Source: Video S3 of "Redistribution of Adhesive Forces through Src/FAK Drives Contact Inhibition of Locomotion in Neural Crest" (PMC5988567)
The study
The authors use cranial neural crest cells dissected from Xenopus laevis embryos and cultured on fibronectin to study contact inhibition of locomotion, in which cells stop and change direction after colliding. They ask what part is played by adhesions to the substrate and adhesions between cells, partly by cutting them with a laser.

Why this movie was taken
It is a control for the laser experiments. An otherwise untreated cell has the cell-matrix adhesions in a protrusion ablated for 30 s from time 0 (405 nm picosecond pulsed laser, area 50 µm²). Membrane RFP outlines the cell; GFP-FAK labels cell-matrix adhesions. Panels: membrane RFP (top left), merge with RFP red and GFP-FAK green (top right), GFP-FAK (bottom left), transmitted light, unlabelled (bottom right). The caption says an asterisk marks the ablation and that the sequence repeats, with a yellow box showing the ablated area on the second pass. Olympus FV1000, 60× lens; one frame every 30 s, clock in min:s from -00:30 to 04:00. Scale bar length not stated.

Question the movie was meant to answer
What happens to the adhesions and to the shape of the cell, if anything, after this laser treatment of a protrusion?

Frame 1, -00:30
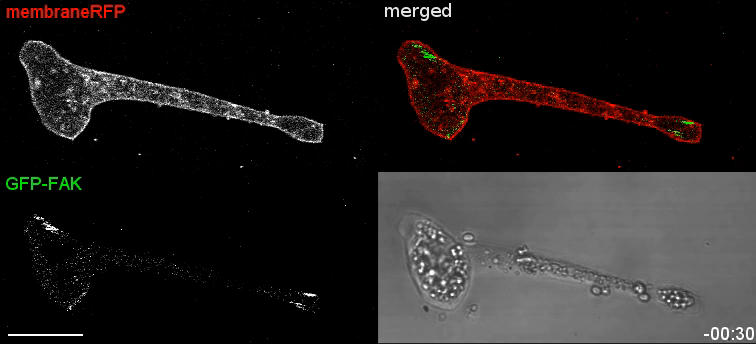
This is a single cranial neural crest cell, a migratory embryonic cell still full of refractile yolk platelets, stretched out on fibronectin. Such cells grip the matrix through integrins, whose cytoplasmic side recruits FAK and other proteins linking to actin. Actomyosin pulls on these sites, so adhesions both hold the cell's shape and bear its contractile force, while FAK signalling helps them turn over.

Here the cell is anchored mainly at its two ends. GFP-FAK forms elongated streaks, typical of adhesions under load, at the far tip of the cell body and in the small foot ending the long process, with a weaker cluster at the body's lower corner. The shaft between has only scattered specks, and its nearly straight, narrowing edges suggest that it is pulled taut between the anchored ends, though tension is not measured here. Membrane RFP runs unbroken around body, shaft and foot, with no partition, as expected for one cell.

The laser will remove adhesions in one protrusion, asking whether local grip is what keeps it extended. If stored tension is high, losing the grip should let the protrusion recoil; if tension is low or other attachments hold, the shape should persist. No ablation has happened yet, so this is the baseline.

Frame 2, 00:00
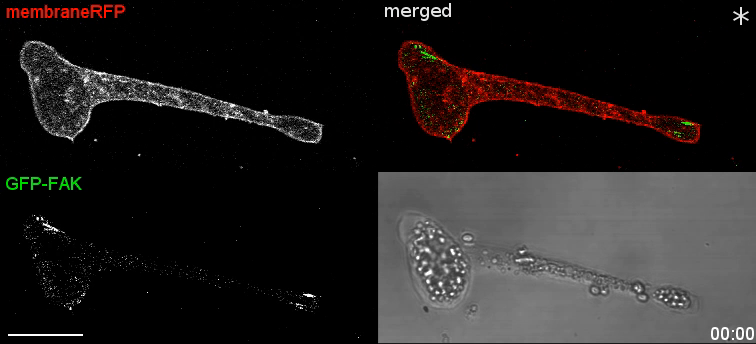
The cell holds its stretched shape as the ablation begins: the asterisk marks the laser step, but no recoil is visible. The foot is the protrusion being treated, because the box drawn on the movie's second pass covers both groups of GFP-FAK streaks in it. Those streaks are still as bright as before, so the laser has not yet acted, or has only begun to, when this image was taken. Body, shaft and foot keep nearly the same length, and membrane RFP stays continuous. The streaks at the body's far tip look slightly sparser, but normal adhesion turnover or a small focus shift, also suggested by the sharper yolk platelets, could explain that.

At the body's lower corner, next to the weak FAK cluster, a short membrane spike stands out slightly further while the edge around it hardly moves. It could be a fine protrusion starting or a fibre coming into view. It lies at the other end of the cell from the foot, so it need not be a laser effect.

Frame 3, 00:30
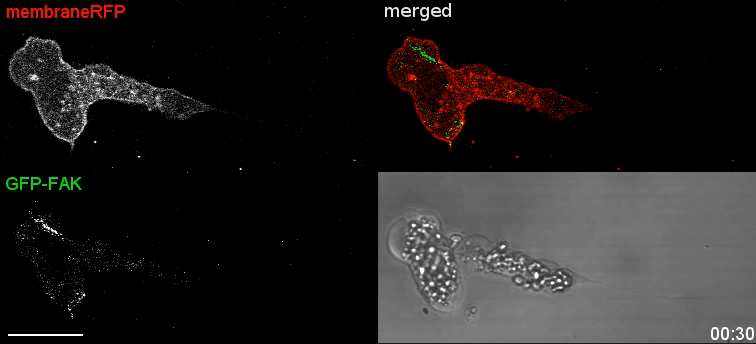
The cell has lost its grip at the foot and the long process has recoiled toward the body, giving up about half its length, roughly 37 µm if the 50 µm² box sets the scale, within 30 s. The irradiated foot was pulled in with it: the end of the shortened process carries dense yolk, and its membrane RFP is only about half as bright as the foot's was, as expected if the laser bleached it. GFP there is probably bleached too, so the recoil is better evidence of lost grip than the missing FAK streaks. A thin thread still runs out and forks, its upper branch passing through the site of one FAK streak and its lower branch close to the other. These are probably retraction fibres, which in other cells stay anchored by integrins without the usual focal adhesion proteins [PMC10920918]. The recoil supports stored tension in the shaft, but elastic release and active contraction, perhaps triggered by laser damage, cannot be separated at this frame rate.

On the opposite side of the body, the small yolk-free rim has swollen by 4–5 µm into a smooth bulge resembling a bleb, and a second clear dome rises at the base of the process; contraction-driven pressure could inflate both. FAK streaks persist at the body's tip, and the lower-corner cluster keeps its brightness in a more compact form. The spike there now reaches about 2 µm beyond the former edge and carries a FAK-positive spot, so it looks more like a fine adherent protrusion than a fibre left by retraction.

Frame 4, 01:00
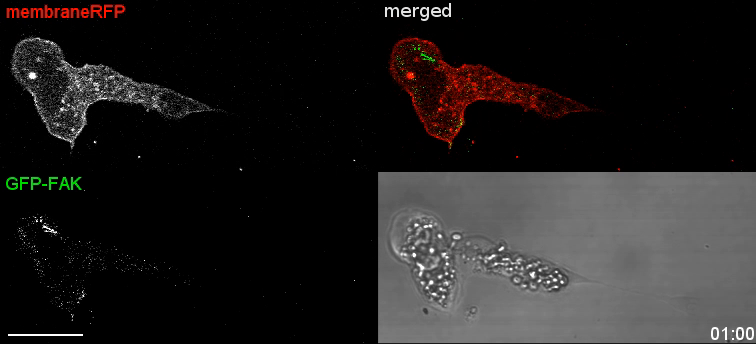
The recoil has stopped: the shortened process keeps almost the same length over these 30 s, with its yolk still packed behind the tapered end and the forked thread still reaching the site of the lost foot. One fast retraction followed by a halt fits release of stored tension until the process reached a new balance. Sustained contraction would probably have kept shortening it, unless the thread's remaining attachments or packed cytoplasm resisted. No FAK streaks appear at the new tip, but GFP-FAK in this irradiated end is probably bleached, so this is only weak evidence that it has not re-anchored.

The other end of the body is remodelling. Its notched outline has rounded into one smooth lobe, and the yolk-free margin wraps further around it while its lower edge draws in, so the bulge is spreading along the cortex rather than growing outward. GFP-FAK is dimmer in the lobe's streaks, the lower corner and the process alike, which points to focus or bleaching more than to selective disassembly of the lobe's adhesions. The lower-corner cluster fades somewhat more than the rest, and the spike beside it keeps its FAK spot.

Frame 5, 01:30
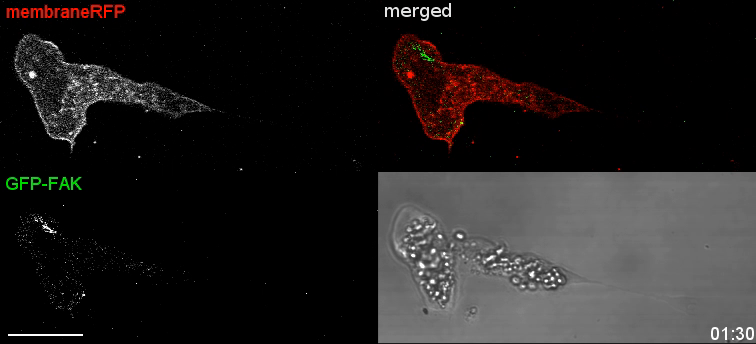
The process has settled at its shorter length. Its tapered tip and trailing thread barely move for a second interval, and no FAK streaks appear at the tip. This strengthens the view that the fast retraction was mostly a one-time release of tension, though remaining attachments could also be resisting further contraction.

The body is still adjusting slowly. The yolk-free lobe at its far end has drawn in along its outer flank and extended slightly at its top, so the earlier bulge is changing shape rather than simply inflating. A bleb regaining its actin cortex on one side could do this, as could the start of a protrusion; actin is not labelled, so these remain guesses. The notch between lobe and shaft has also become shallower.

The FAK streaks beside the lobe persist in place, so this end probably still anchors the cell. At the lower corner, the FAK cluster has shrunk to a small spot. The membrane spike there is slightly longer, so it is extending rather than being left behind by a retreating edge, although its own FAK spot is faint in this frame.

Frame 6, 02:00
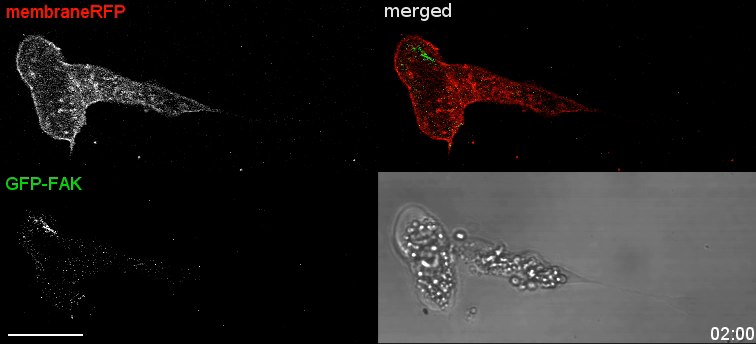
The cell is close to a new mechanical balance in length. The shortened process stays put for a third interval, its thread still runs toward the lost foot, and no FAK streaks appear at its tip, which again fits a single release of tension followed by a hold. Its surface is not quiet, however: a small clear dome has risen from the upper flank of the process, behind its yolk-packed end. Membrane RFP is only hazy there, so the dome probably stands above the adherent surface and may be a bleb over a weak stretch of cortex.

The remaining strong grip is at the body's far end, where the FAK streaks keep their place and orientation but look slightly thinner. That is within the variation seen in earlier frames and in line with gradual bleaching, so I would not call it disassembly. The lobe around them is a little smoother and keeps its yolk-free rim, with no clear advance that would indicate a new protrusion.

At the lower corner, the compact FAK spot inside the edge has dispersed into faint specks. The membrane spike has lengthened again and its FAK spot is bright, so a small adhesion probably holds it; it resembles a filopodium more than a passive retraction fibre.

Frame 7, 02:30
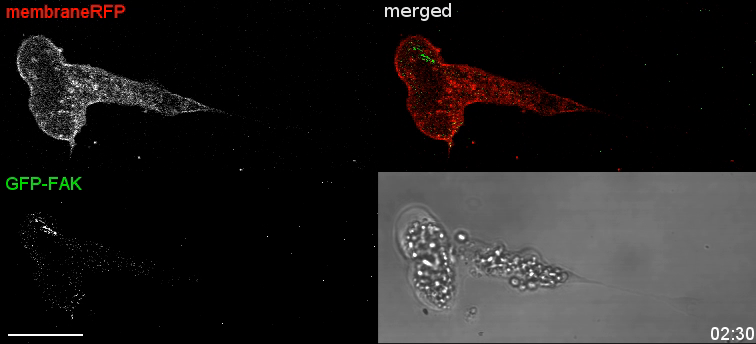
The retracted process holds for a fourth interval, with its tip and thread in place and no FAK streaks appearing there. Its surface is still active: the clear dome on its upper flank has swollen into a rounded, bleb-like bulge.

The body is changing too, its outer flank bulging by about 1.5 µm away from the shaft. Membrane RFP, nearly straight along this side before, now dips into a shallow waist below the lobe and then rounds outward over the lower body, with a narrow yolk-free rim beneath. Internal pressure pushing out weakly supported stretches of cortex could produce both bulges. A slow rounding-up where adhesion is sparse could also explain the body's flank, and without an actin marker I cannot choose.

The FAK streaks in the lobe keep their position and orientation, though a gap now separates the upper part from the lower. That may be partial turnover, but it is close to the frame-to-frame variation. At the lower corner, the spike keeps its small FAK spot, without a mature adhesion forming.

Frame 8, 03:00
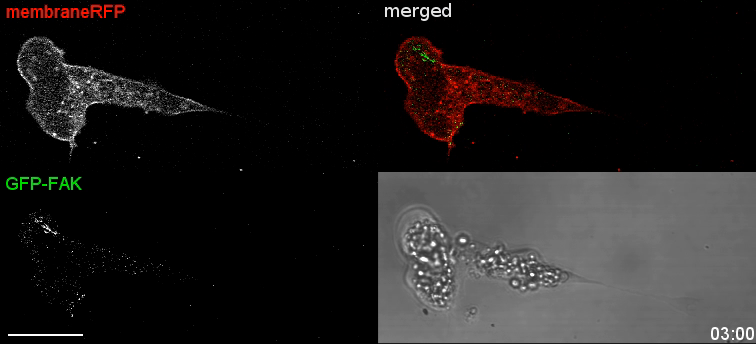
The cell keeps adjusting its surface while the retracted process holds for a fifth interval, its tip and thread in place and no FAK streaks appearing there. The bulge on the body's outer flank has grown a little further, by about 0.6 µm against roughly 1.5 µm in the previous interval, so its expansion is slowing. Membrane RFP turns in more sharply at the waist below the lobe, then swings out over a broader shoulder, and the clear, yolk-free margin beneath that shoulder has widened. Membrane and fluid cytoplasm moving outward ahead of the yolk favour pressure-driven, bleb-like expansion over simple rounding-up, though a thin actin-driven protrusion could also exclude yolk. The dome on the upper flank of the process has broadened in the same interval, so the bulging is not confined to the body.

FAK shows no streaks at the shoulder's edge, so the expansion is not visibly backed by new mature adhesions. The lobe's streaks persist, so that end probably still anchors the cell. At the lower corner, the spike has lengthened slightly and keeps its FAK spot, while the cluster inside the edge stays faint.

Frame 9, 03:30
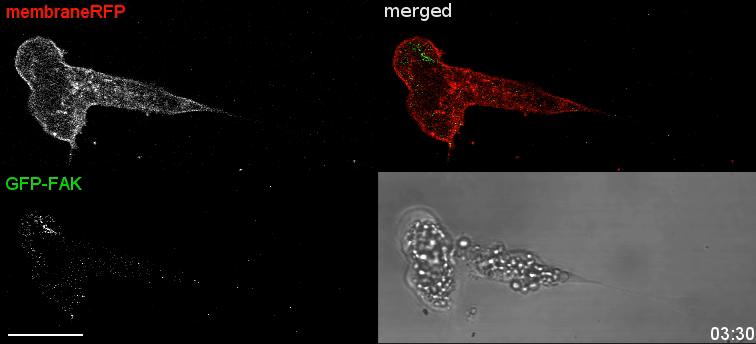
The cell's outward bulging has shifted back to the lobe at the body's far end, while the lower shoulder has stopped growing and drawn back very slightly. Membrane RFP has moved out by under 1 µm along the lobe's outer flank and the yolk-free rim there is a little wider. The dome on the process has flattened, and yolk platelets now occupy it. A bulge that swells clear, then subsides and fills with granules is typical of a bleb regaining its cortex, though the cortex is not labelled. The small advance of the lobe would fit cytoplasm under pressure pushing out whichever stretch of cortex is weakest, but a thin actin-driven protrusion cannot be excluded.

The lobe's FAK streaks stay in place rather than following the moving edge, so this expansion is not visibly backed by new mature adhesions. The upper streaks look more broken up, which is close to earlier frame-to-frame variation. At the lower corner, the spike is now about 5 µm long and keeps a bright FAK spot near its base.

The retracted process holds for a sixth interval, its thread in place and no FAK streaks at its tip. The cell therefore remains shortened and has not visibly regained strong grip there.

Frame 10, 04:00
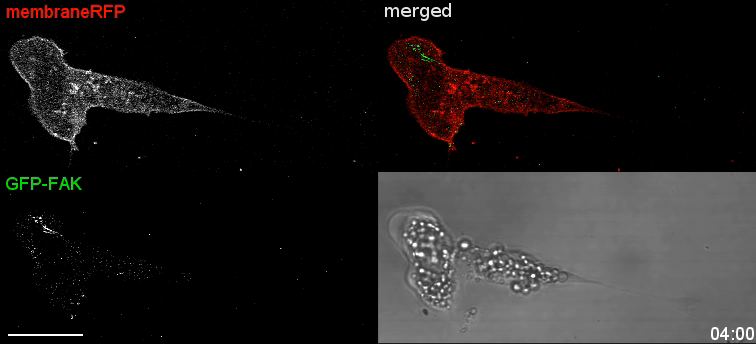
The cell is pushing the lobe outward faster than in the last interval, by about 2 µm in 30 s, on the side facing away from the retracted process. Membrane RFP has advanced clearly along the lobe's outer flank and the yolk-free margin there is much wider, while the lower shoulder stays put. Two successive advances in one place make a directed extension more likely than passive rounding-up. A bleb or an actin-driven protrusion could produce it, and repolarisation away from the lost foot is only a possibility.

The lobe's FAK streaks keep their position and the main one looks crisper, but none follow the new edge, so this end probably still anchors the cell without new mature grip beneath the advance. The lower-corner spike keeps its small FAK spot.

The process holds its length for a seventh interval, its thread in place and no FAK streaks at its tip, but its shape has changed since the recoil. The paddle-shaped end has smoothed into a cone, thinner toward the tip and wider in the middle, so cytoplasm has shifted back toward the body. The dim membrane of the irradiated end has partly evened out with the rest, as expected if membrane RFP spreads through a continuous membrane. In this cell, losing the foot's grip was followed by one fast recoil, then several minutes without re-extension; laser damage remains a possible contributor.

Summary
A migrating neural crest cell balances actomyosin pull and membrane tension against integrin adhesions to fibronectin, where FAK is recruited. At -00:30 this cell is stretched between FAK streaks in the foot of a long process and others at the far end of the body. At 00:00 both sets and the stretched shape persist. By 00:30 the irradiated foot has let go and the process has lost about half its length, roughly 37 µm, packing yolk into a wider shaft and leaving a thin forked thread. It then keeps that length to 04:00, which fits a single release of stored tension, while its paddle-shaped end slowly smooths into a cone as cytoplasm shifts toward the body.

The far-end FAK streaks remain, dimming gradually, so that end probably stays anchored. The surface keeps adjusting: yolk-free bulges appear on the body and at the base of the process by 00:30, a dome rises on the process at 02:00–03:00 and then flattens, a shoulder swells on the body at 02:30–03:00, and the far lobe advances at 03:30–04:00. Pressure-driven blebbing or actin-driven protrusion could explain these changes.

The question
After the treatment, the targeted protrusion loses its hold and collapses toward the body, while adhesions at the far end of the body survive. The box on the second pass confirms that the foot and its FAK streaks were the target. Frames -00:30 and 00:00 against 00:30 show the collapse; 01:00–04:00 show that the process does not re-extend.

The movie answers clearly what happened to this cell's shape, less completely what happened to its adhesions, and only partly why. In other movies of the paper the same kind of laser box darkens both GFP and membrane RFP, and here the retracted end is dim in RFP, so missing FAK signal alone cannot separate adhesion loss from bleaching; the recoil is the stronger evidence. For the same reason, the absence of FAK streaks at the new tip is weak evidence against re-anchoring. Loss of grip and recoil fall in one 30 s interval, so their order is unresolved. The laser could also have cut actin or membrane or triggered contraction. The unbroken membrane outline and the gradual return of membrane RFP to the irradiated end argue against gross rupture. This is one cell without its own off-adhesion control. In another movie, irradiating a cell–cell contact caused no comparable recoil over 4 min, which argues against a general laser effect, but those cells were FAK-inhibited and in pairs.

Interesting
1. The thread forks at the former foot and stays there to 04:00; one branch runs through the site of an upper FAK streak and the other lies close to the lower ones. Some matrix attachment probably survived at the ablated adhesions (fairly sure). Retraction fibres in other cells are anchored by integrins lacking the usual focal adhesion proteins [PMC10920918], though bleached FAK could equally be present. Labelled integrin or paxillin, and cutting the thread, would test whether it bears load and limits recoil.

2. Yolk-free bulges appear far from the laser box in the same interval as the recoil (00:30). Retraction may raise internal pressure and inflate blebs where the cortex is weak (moderately sure). A laser response is an alternative: in another movie, of a FAK-inhibited pair, a similar dome rises beside the irradiated area without an immediate collapse. Faster imaging of an actin reporter, with and without blebbistatin, would help, though blebbistatin would also lower the tension before ablation.

3. At 00:30 a spike at the body's lower corner extends beyond the former edge with a FAK-positive spot near its base. It lengthens to about 5 µm by 03:30 and remains at 04:00, while the FAK cluster beside it fades to about a third of its starting brightness, more than the far-end streaks do. Adhesion may be shifting from this edge into a filopodium-like protrusion as load is redistributed (low confidence; normal turnover could explain it). Traction force microscopy with GFP-FAK in many cells, including off-adhesion laser controls, would test this.

